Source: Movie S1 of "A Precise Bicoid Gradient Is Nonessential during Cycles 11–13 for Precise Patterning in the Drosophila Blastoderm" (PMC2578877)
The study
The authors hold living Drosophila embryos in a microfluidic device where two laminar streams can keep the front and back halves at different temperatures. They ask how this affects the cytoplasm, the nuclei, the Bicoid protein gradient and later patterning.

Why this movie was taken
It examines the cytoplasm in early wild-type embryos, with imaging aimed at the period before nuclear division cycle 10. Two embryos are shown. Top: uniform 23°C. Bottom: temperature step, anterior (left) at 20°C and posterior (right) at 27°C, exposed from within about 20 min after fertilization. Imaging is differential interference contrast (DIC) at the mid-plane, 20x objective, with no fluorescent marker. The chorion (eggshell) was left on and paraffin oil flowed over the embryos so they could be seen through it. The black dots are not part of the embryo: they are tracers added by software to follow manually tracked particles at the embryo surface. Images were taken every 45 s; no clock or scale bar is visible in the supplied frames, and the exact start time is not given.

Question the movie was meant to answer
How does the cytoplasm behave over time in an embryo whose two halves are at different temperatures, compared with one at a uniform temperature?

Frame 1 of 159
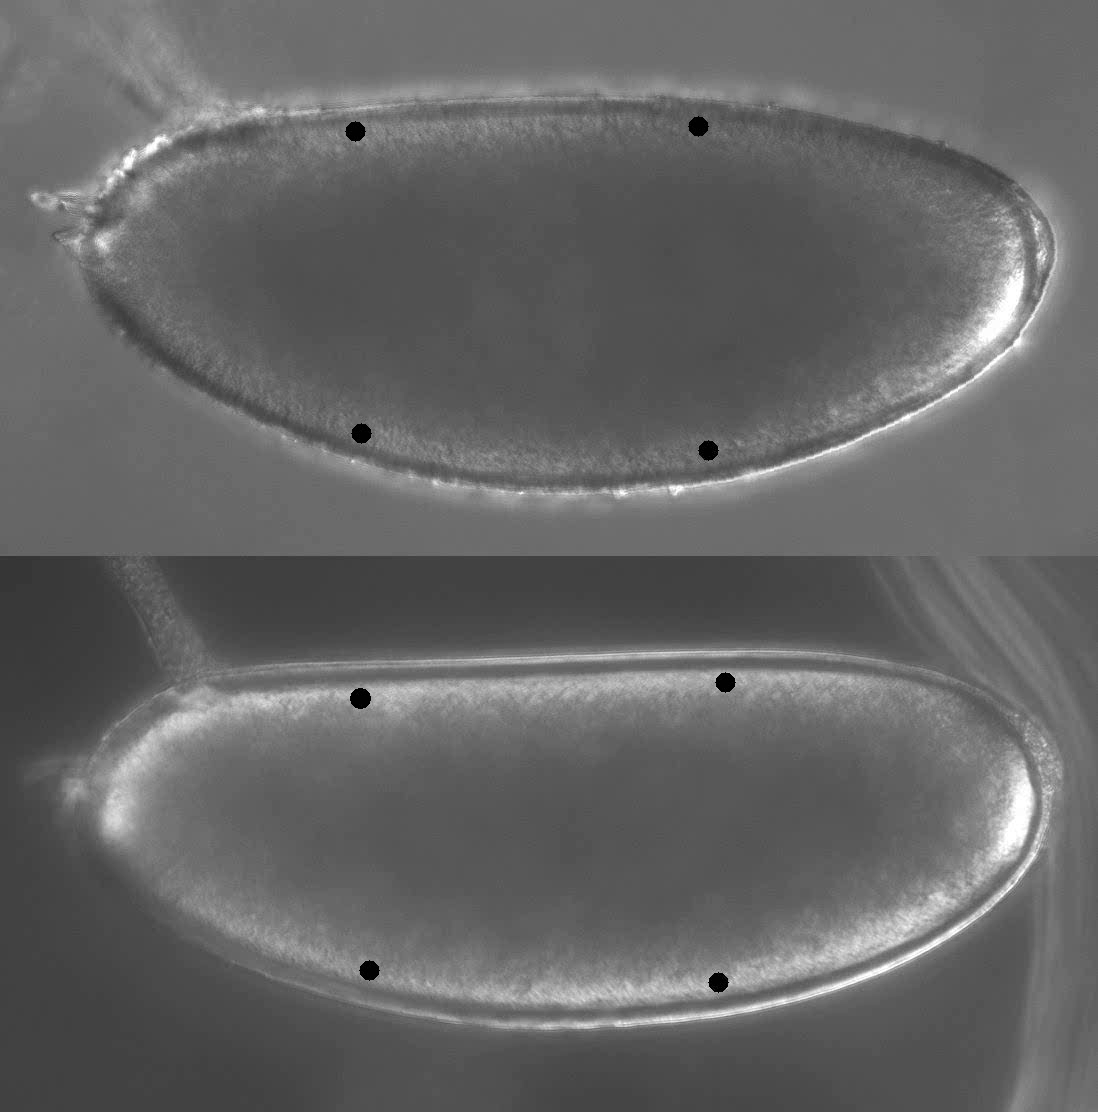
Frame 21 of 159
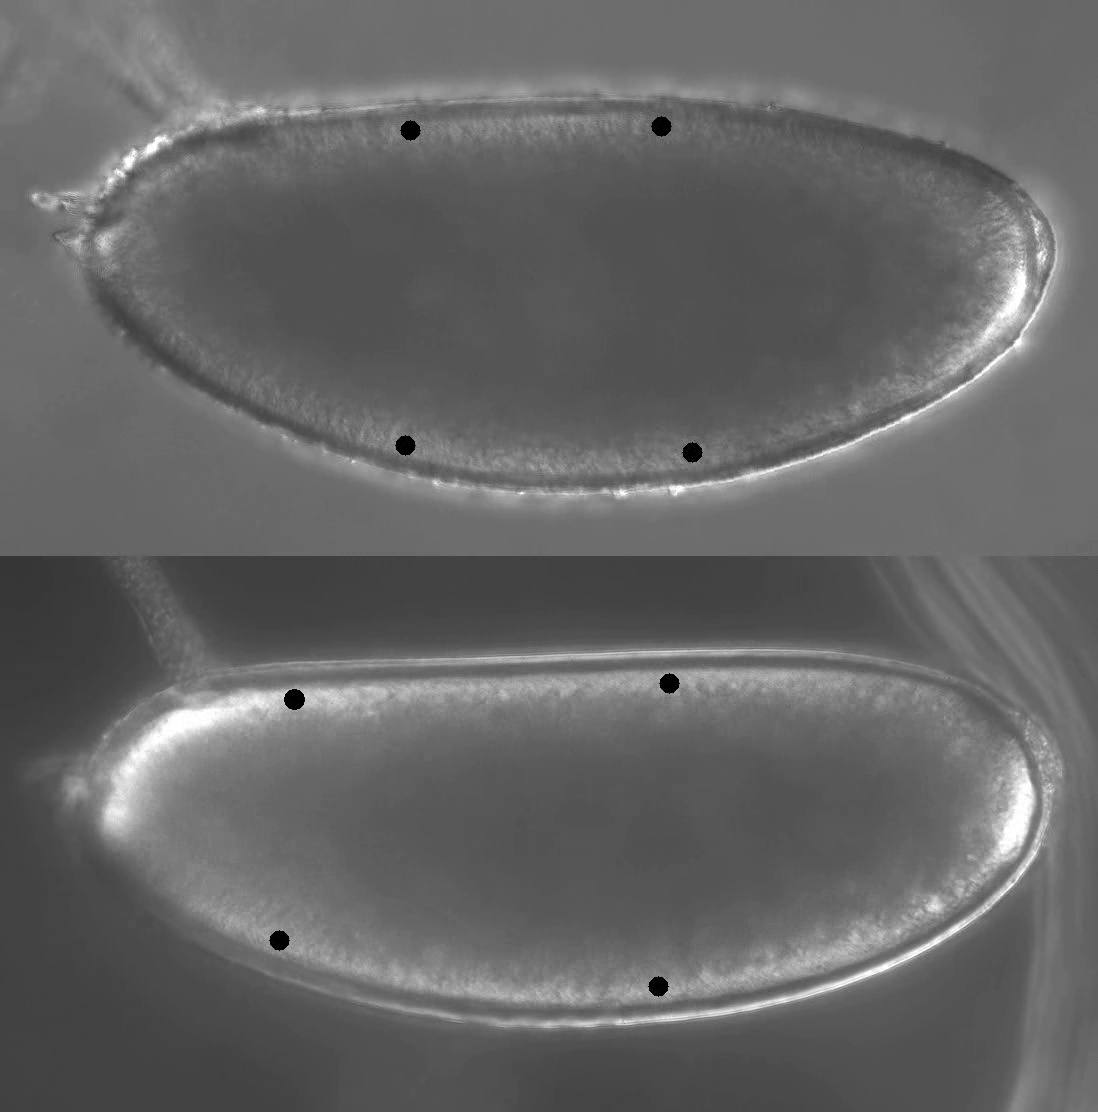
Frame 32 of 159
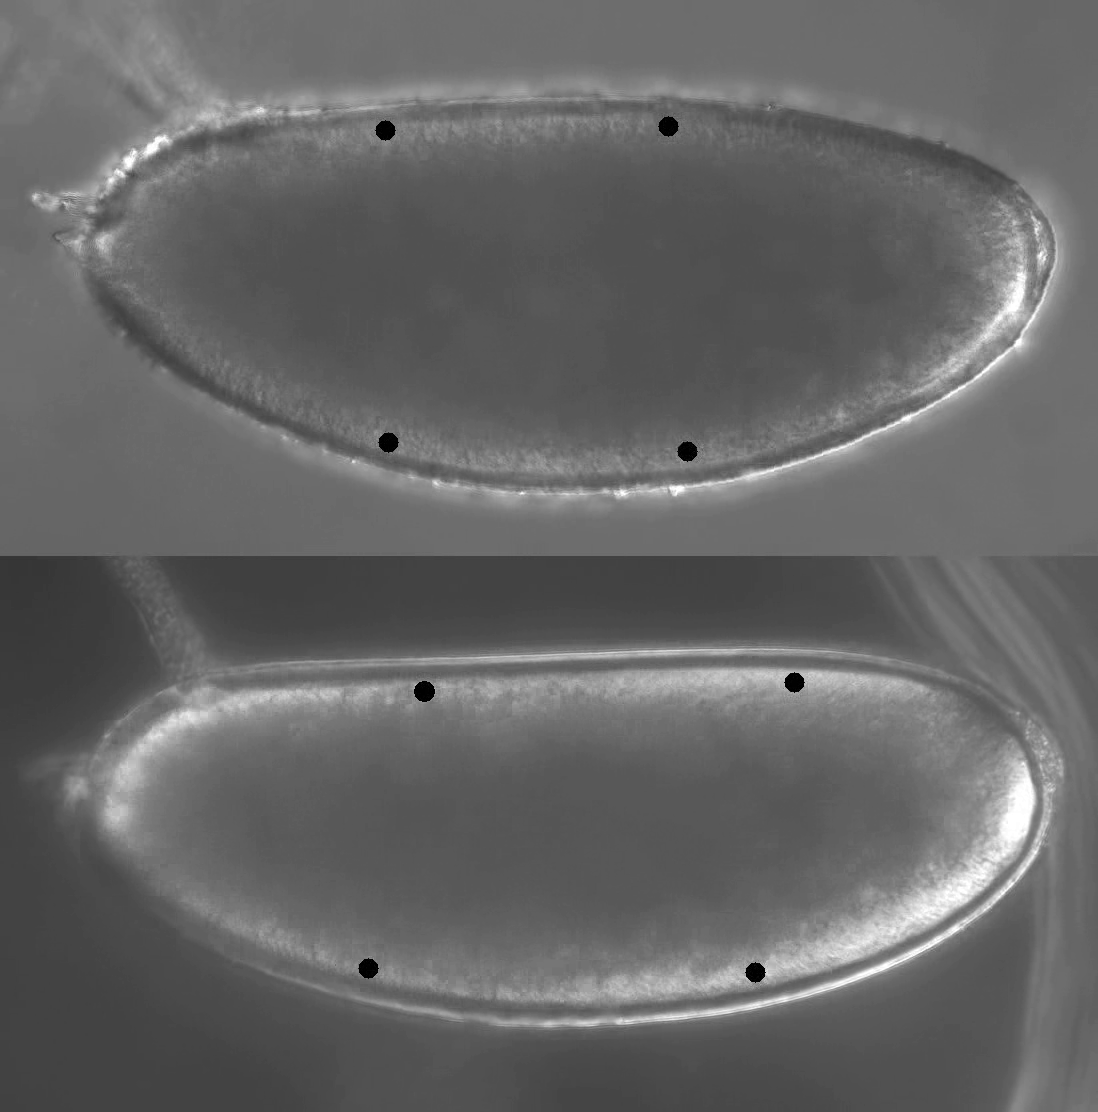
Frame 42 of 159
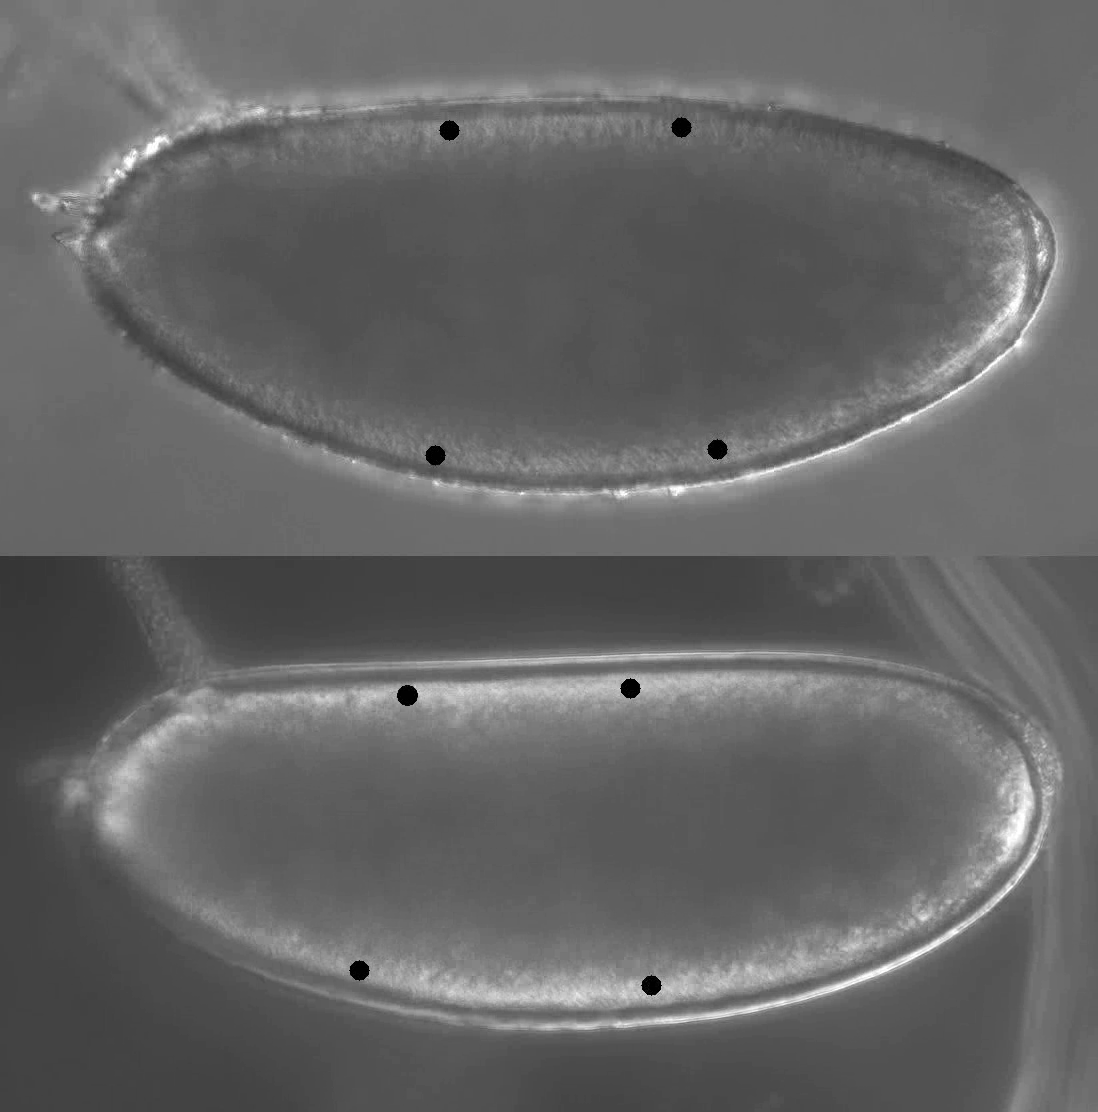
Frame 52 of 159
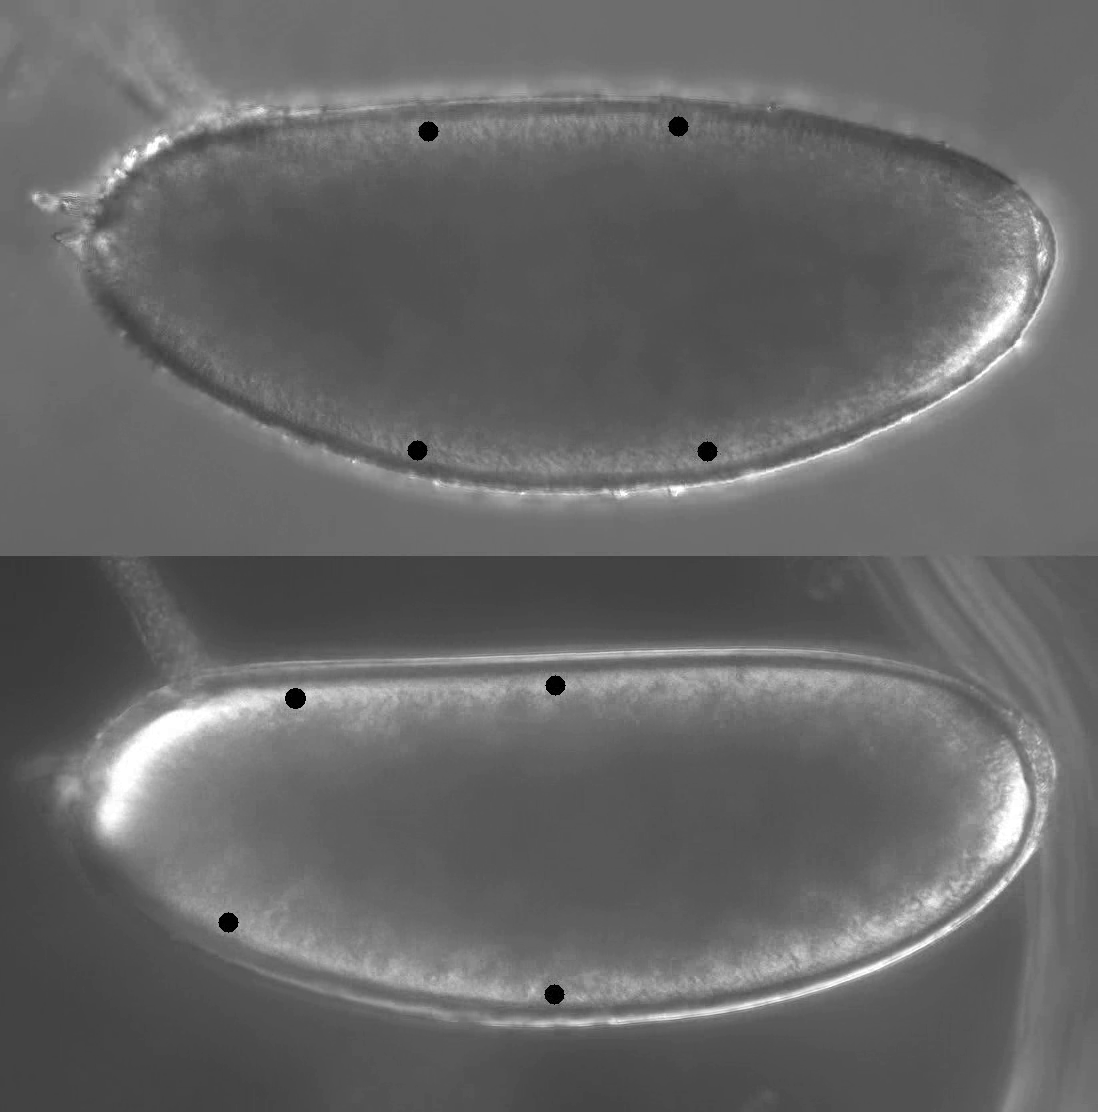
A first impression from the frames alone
The two halves keep the same order and a bounded lag for the whole movie, as if frequency-locked. Seen: the dorsal warm-side tracer turns back from its posterior extreme near frames 32, 66, 84, 114 and 149. The dorsal cool-side tracer follows near 37, 68, 91, 120 and 153. The anterior turns are also warm-first. The lag is only a few frames (about 2-5 min) and shows no growth over nearly two hours. Established: early cell-cycle rates in flies rise strongly with temperature between 20 and 27°C. Inference: two independent clocks would drift apart and at times the cool half would lead, but this is never seen. The halves may therefore be entrained at a common rate with a fixed phase gradient, either biochemically (shared Cdk1 oscillator or diffusing regulators) or because the surface motion itself is mechanically coupled while the clocks drift. The notes infer out-of-phase halves but do not draw this consequence. Tracers move between halves, so the lags are approximate.

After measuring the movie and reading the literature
Half-warm fly egg sloshes at one shared rhythm
In one fly egg kept warm at one end and cool at the other, the surface sloshed back and forth at the same rhythm in both halves for five swings, but the short delay between the halves is not the delay between their division clocks, and whether those clocks are coupled was not tested.

No clock was visible in this movie and there is one stepped embryo, so clock locking remains untested. The one test available, whether the surface lag equals the nuclear lag, came out against using the lag as a clock reading.

A fly embryo divides its nuclei in shared cytoplasm, and each division comes with contraction and relaxation of the surface. With one half at 27 C and the other at 20 C, independent clocks should differ about two-fold in rate by my calculation from published activation energies.

The surface pattern is real. Flow at fixed positions agrees with the added dots. Same-direction reversals are warm-first in 11 of 11 dorsal and 11 of 11 ventral cases, and each half completes five intervals averaging 29 frames. Dorsal lag is 7.1 +/- 1.9 frames. No flow cycle slips, but windowed lags are slightly larger late in the movie, so slow drift of a few frames is not excluded. The timescale was wrong: Fig 1's labels match frames 1 and 96, giving about 19 s per frame rather than the stated 45 s. The movie is about 50 min and the lag about 1.5-3 min.

In Movie S3 nuclei and flow can be read in the same embryo. Flow reversals lag by 0.9-4.2 frames, nuclear contrast by 7.8 and 11.6. Flow therefore understates the clock lag, although both rose during that movie. A likely reason is geometric: in the uniform embryo the halves mostly move as mirror images (5 of 5 dorsal but 3 of 5 ventral windows), so strong same-direction flow through mid-egg suggests halves far out of step. Comparing mirror events in S1 gives about 5-8 min, modulo one cycle. On that measure 'warm always first' cannot be established from flow.

What survives is the equal count, 5:5. Passive dragging by one half could give it, although the delay and a second spatial mode argue against the simplest version. S3 nuclei also show cool and warm intervals within about 20% of each other, but for one interval each. Fig S3 shows three division waves in each half, with the lag rising and then holding near 9 min. In another embryo the cool half later divides alone.

The paper already explains the sloshing and plots the nuclear lag for cycles 11-13. What is left as new is the equal count before cycle 10 in one embryo and the demonstration that flow lag is a poor clock reading. Coupled clocks, slow hidden drift and mechanical dragging remain about equally likely.

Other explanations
(1) One half drives the flow and the other follows passively, so 5:5 is mechanical. For: a continuous sheet must move together and mid-egg moves most. Against: passive following should have little delay; the observed delay and second mode need a second or travelling source; S3 nuclei cycle in both halves. About 30%.
(2) Clocks drift slowly and flow hides or understates it. For: S3 nuclear peak lag 5.9 then 8.7 min; Fig S3 lag by eye about 1-2, then about 9, then about 9 min; S1 windowed lag slightly larger late; the cool half later divides alone. Against: no slipped flow cycle in S1 (5:5); three wavefronts in each half in Fig S3. About 35%.
(3) Genuine 1:1 coupling with a large phase offset. For: 5:5 in S1 flow and equal wavefront counts in Fig S3. Against: no clock marker in S1, n = 1, S3 covers about two cycles. About 35%.
(4) Tracking or stage artefact: rejected for the main pattern, since image correlation agrees with tracers and shifts are far smaller than flow; it does affect frames 81-88 and 143-146.
(5) Uniform embryos do the same: rejected, as the top embryo is largely mirror-symmetric and S2 flow is at most 1.7 px/frame rms against up to 11.9 in S3.

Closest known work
NEAREST: PMC2578877 (source; passages and figures opened): same embryo, the sloshing, its period, and a nuclear version of the lag in Fig S3. Left as new: the 5:5 count at fixed positions before cycle 10, and the measurement that flow lag understates nuclear lag in S3.
PMC10645513 (passages opened): cortical contractions drive whole-embryo flow in cycles 4-6; same mechanics, uniform temperature, symmetric flow.
PMC12394406 (passages opened): 84 kJ/mol for fly cycle 11; supplies the expected rate difference, whole-embryo timing.
PMC3813724 (abstract only): mitotic wavefronts in a mechanically excitable embryo, uniform temperature.
PMC7314552 (abstract only): faster regions pace mitotic waves in frog extracts; pacemakers set by nuclei, not heat.
Recalled but not found or read: Deneke 2016 on Cdk1 waves, Anderson 2017 on temperature gradients in frog embryos, Lucchetta 2005 on the first temperature-step device. Any of these may narrow what is new.

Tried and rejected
Tracers alone: rejected as sole evidence because they migrate and one jumps. Single-frequency phase fit over the whole movie: erratic because the period is not constant. Spectral period per position: about 27 frames at most positions, coarse. Nuclear peak-count density in S3: noisy, replaced by nuclear contrast. S6 posterior cycle count: contrast gave extra posterior peaks, but posterior nuclei are too dim to read and yolk texture dominates, so it is evidence neither way. My earlier statement that flow lag misses changes in nuclear lag is withdrawn: in S3 both rose. S4 flow not measured.

